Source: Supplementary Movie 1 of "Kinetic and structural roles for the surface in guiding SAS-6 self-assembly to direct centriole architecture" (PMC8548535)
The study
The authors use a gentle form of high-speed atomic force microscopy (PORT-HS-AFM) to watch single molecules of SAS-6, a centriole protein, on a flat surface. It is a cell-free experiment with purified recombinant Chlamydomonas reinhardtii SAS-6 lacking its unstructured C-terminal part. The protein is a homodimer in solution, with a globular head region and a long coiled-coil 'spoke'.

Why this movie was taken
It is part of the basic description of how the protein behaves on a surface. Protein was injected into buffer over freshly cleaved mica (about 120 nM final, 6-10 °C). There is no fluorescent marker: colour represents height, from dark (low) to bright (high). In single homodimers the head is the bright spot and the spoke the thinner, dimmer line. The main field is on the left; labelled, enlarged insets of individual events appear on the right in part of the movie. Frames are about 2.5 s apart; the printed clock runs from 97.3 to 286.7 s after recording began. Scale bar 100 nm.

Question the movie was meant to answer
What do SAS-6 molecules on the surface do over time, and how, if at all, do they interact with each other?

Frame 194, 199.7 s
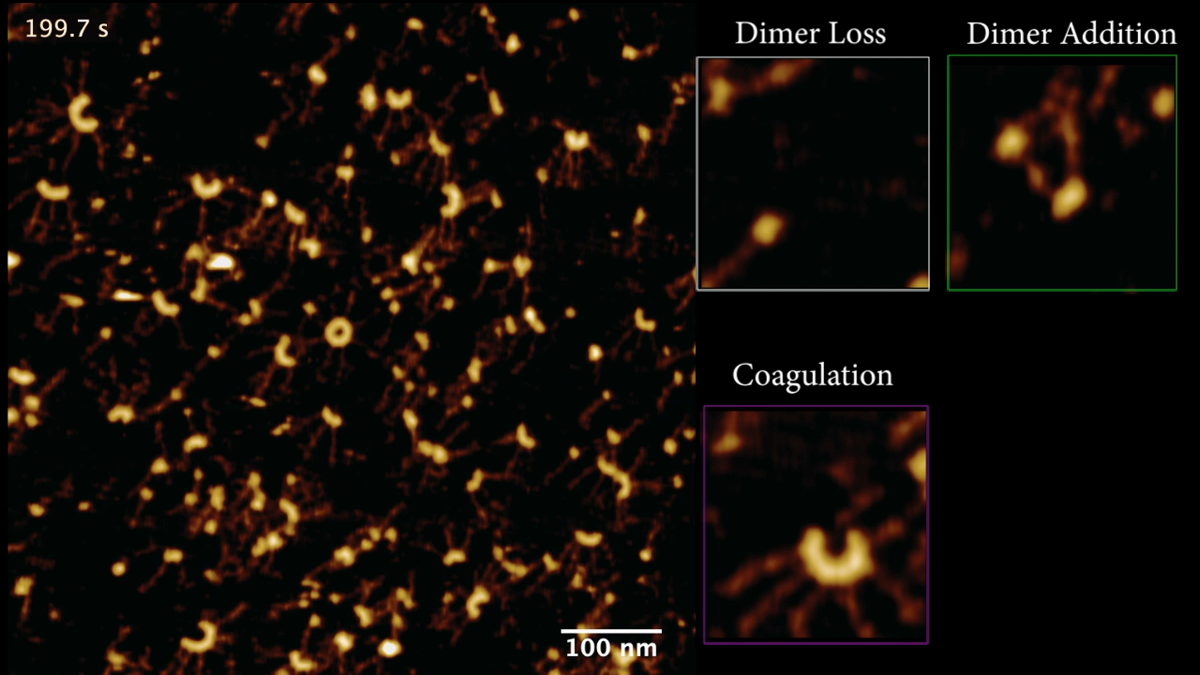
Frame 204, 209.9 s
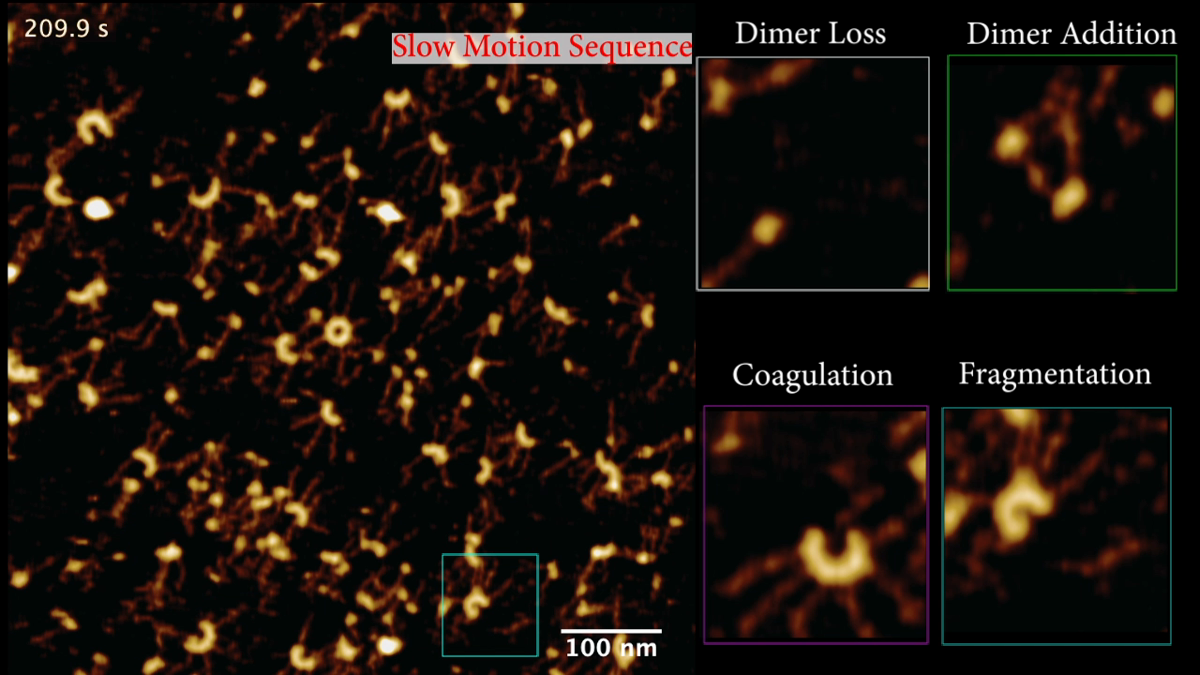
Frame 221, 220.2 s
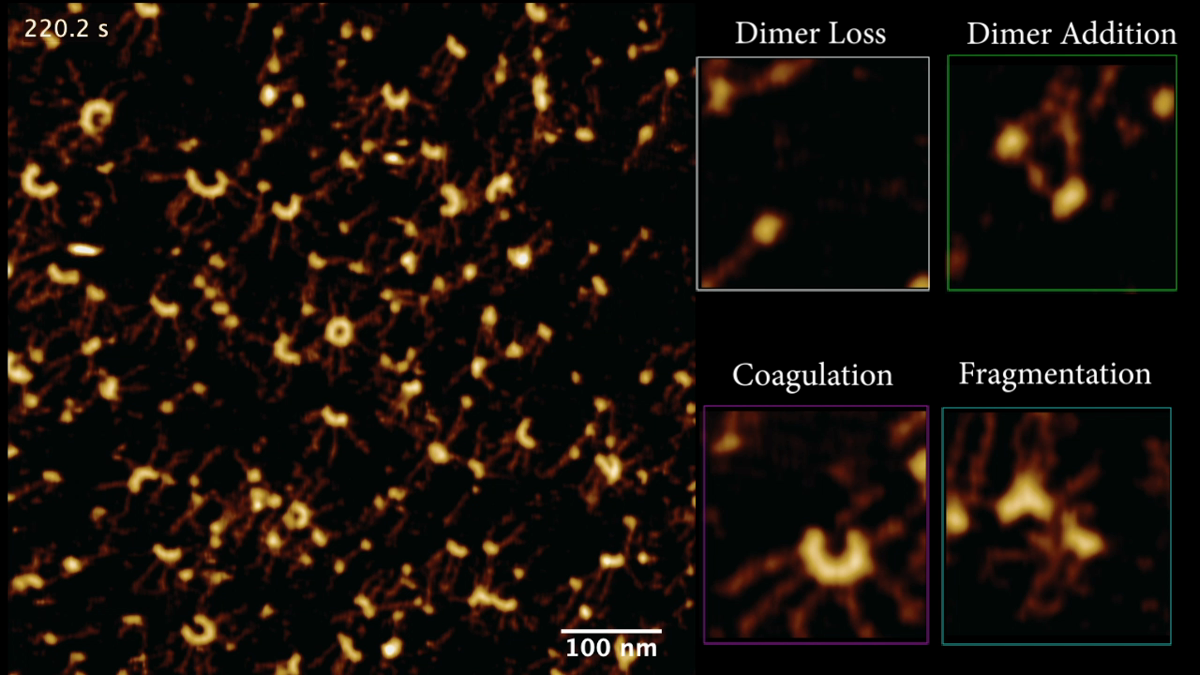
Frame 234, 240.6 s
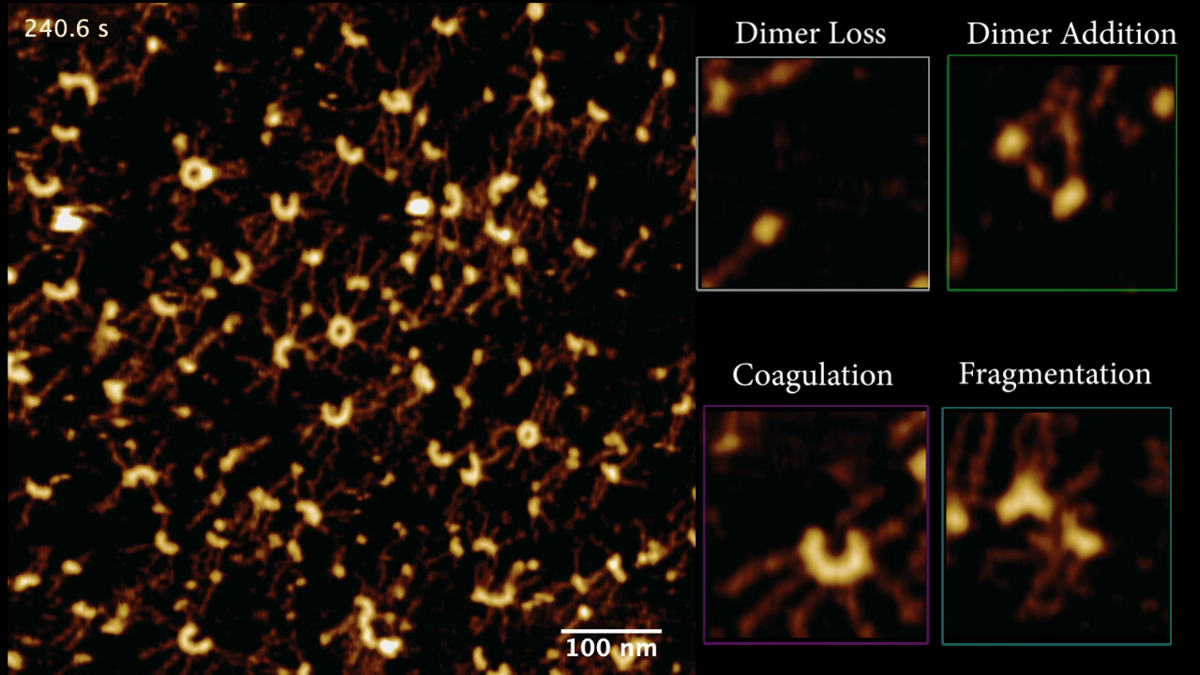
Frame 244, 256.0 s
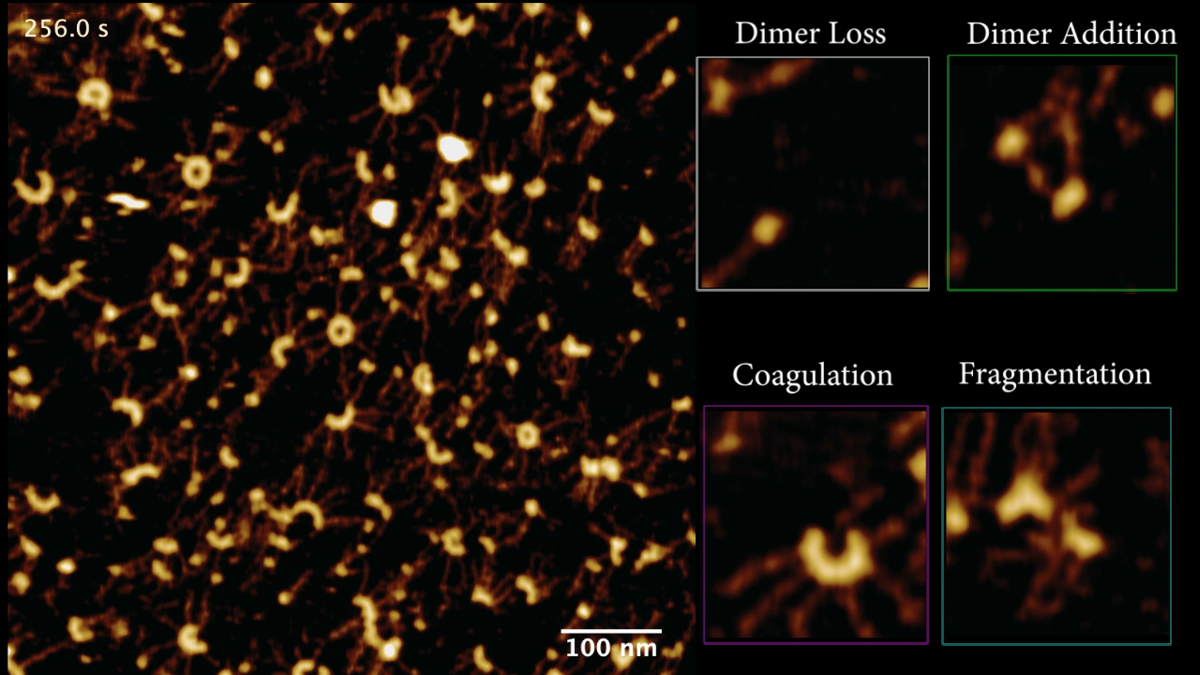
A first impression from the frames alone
Arcs pass through a spiral state with one end tucked inside the other, and this state has different fates. Seen: the future original ring is a spiral-like C at 174.1-176.6 s and a smooth ring by 179.2 s. The upper-left horseshoe shows an inturned end at 220.2 s, but is broken by 222.7 s. The C between the rings has an inturned end at 268.8 and 276.5 s after looking closed at 266.2 s. So the same overlapped shape can precede closure, precede breakage or follow opening. Inference: the ends may miss each other because the arc has a slight helical pitch that the surface flattens, or because it carries one dimer too many. Closure would then need loss of that dimer or sliding of an end, which could be a slow error-correction step.

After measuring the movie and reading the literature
A SAS-6 arc hooks inward before closing
One chain of the centriole protein SAS-6 held a hook shape, one end tucked inside the other, for three scans before becoming a closed ring; this was clear in only one of five lasting rings and did not clearly repeat in another movie.

Two tests limit this finding. Head area cannot tell a nine-dimer from a ten-dimer spiral: simulations give 630 and 665 px, and the observed mean is 642 with 26 px noise per scan. And a test for hooked arcs gathering before closure found no enrichment in movie 2, where 19 of 35 fits failed. So the cause, and any role in error correction, are untested.

SAS-6 dimers landing on mica join into arcs that can close into the ring at the heart of the centriole. The first reader proposed that arcs pass through a tucked, spiral state with several fates.

For the original ring the shape is real. Three successive scans, 171.5 to 176.6 s, show a continuous hook with one end inside the other, then a smooth ring at 179.2 s. In the two clearest scans the ridge jumps by 9-11 nm, against at most 2.5 nm in later closed scans. Area rose from 402 to 622 px just before the hook and was 636 at closure. The arc therefore reached about ring size first and waited about 5-8 s. Whether one dimer was lost is open: fitted length and span favour eight or nine dimers, but area was slightly above the ring mean at both thresholds, and spokes could not be counted. Neither end looks raised in display brightness.

The other examples are weaker. The upper-left arc has a dim inner lobe in one scan before breaking, and the C has a dim lobe that could be a neighbour; neither clearly separates from plain arcs. An earlier tucked scan of the original arc was followed by shrinkage, so mixed fates rest mainly on this one arc.

Nor is the state a general path. A clear spiral preceded 1 of 5 lasting rings; one was ambiguous and three closed between scans without it. No clear repeat was found in the two other movies.

My inference is in-plane bending of a surface-held arc whose ends must come into register. The paper's angle measurements show such flexibility. A flattened helix or a surplus dimer remain possible. The paper reports reversible closure and an intrinsic helix, and shows hooked 'open' outlines without comment. The companion study PMC8217511 already postulates a helical intermediate before closure, and ClpB shows ring-spiral exchange. What remains new is one directly imaged hooked arc that became a ring.

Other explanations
1. One dimer too many, lost on closure: about 25%. The positive-control simulation came out against excluding it: at the width that reproduces the ring, a 9-mer spiral gives areas 630/446 and a 10-mer 665/494; observed means 642/477 lie between, with per-scan noise of 26-27 px. Fitted length and span argue against it.
2. Flattened helical pitch, which may itself cause the misregistry: about 15%. For: the paper models an intrinsic helix and reports S shapes. Not testable here: one clear case, no handedness statistics; no raised end seen in display brightness.
3. Inner end is an unbound neighbouring dimer: about 15% for the original ring (ridge continuous in three scans), about 50% for the dim lobes of the C and upper-left arcs.
4. Motion during the raster: below 5% for the original ring, about 30% for the single-scan upper-left case.
Rivals overlap and need not sum to one.

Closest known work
Nearest: PMC8217511 (opened, passages): same protein and method; postulates a shallow helical intermediate that closes into a ring. It was not seen there: the helix observed needs a monobody. Left as new: one directly imaged hooked arc, lasting three scans, that became a ring.
PMC8548535 (source, passages): same movie; reversible closure and intrinsic helix; tucked ends drawn or shown but not described.
PMC5984625 (opened, passages): HS-AFM of ClpB hexamers switching between round ring, spiral, half-spiral and open ring; same kind of exchange, ATP-driven and a different protein.
PMC11919738 (abstract opening only): Vipp1 spirals converge to a ring on membranes.
PMC7023455 (abstract opening only): theory of adsorbed helical filaments.

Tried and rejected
Tests the claim needs, and results. (a) Dimer number by area, with simulated 8-, 9- and 10-mer controls: inconclusive between 9 and 10; my earlier reading that unchanged area counts against a surplus dimer is withdrawn as too strong. (b) Dimer number by spokes: tried, unreliable among crossing neighbours. (c) One end on top of the other: no brightness excess, but true height is not available. (d) Enrichment before closure: movie 2 acceptable fits show none, and 19 of 35 fits failed; not scored for all arcs of the main movie. (e) Necessary step: against, three of five rings closed without a seen spiral, though 2.5 s sampling could miss a brief one. (f) Different surface stickiness or replicate assembly movies: not available. Skeleton length failed where arms touch. The radial-jump measure does not separate the upper-left arc from plain arcs. The length fit was not itself run on simulated spirals of known size.

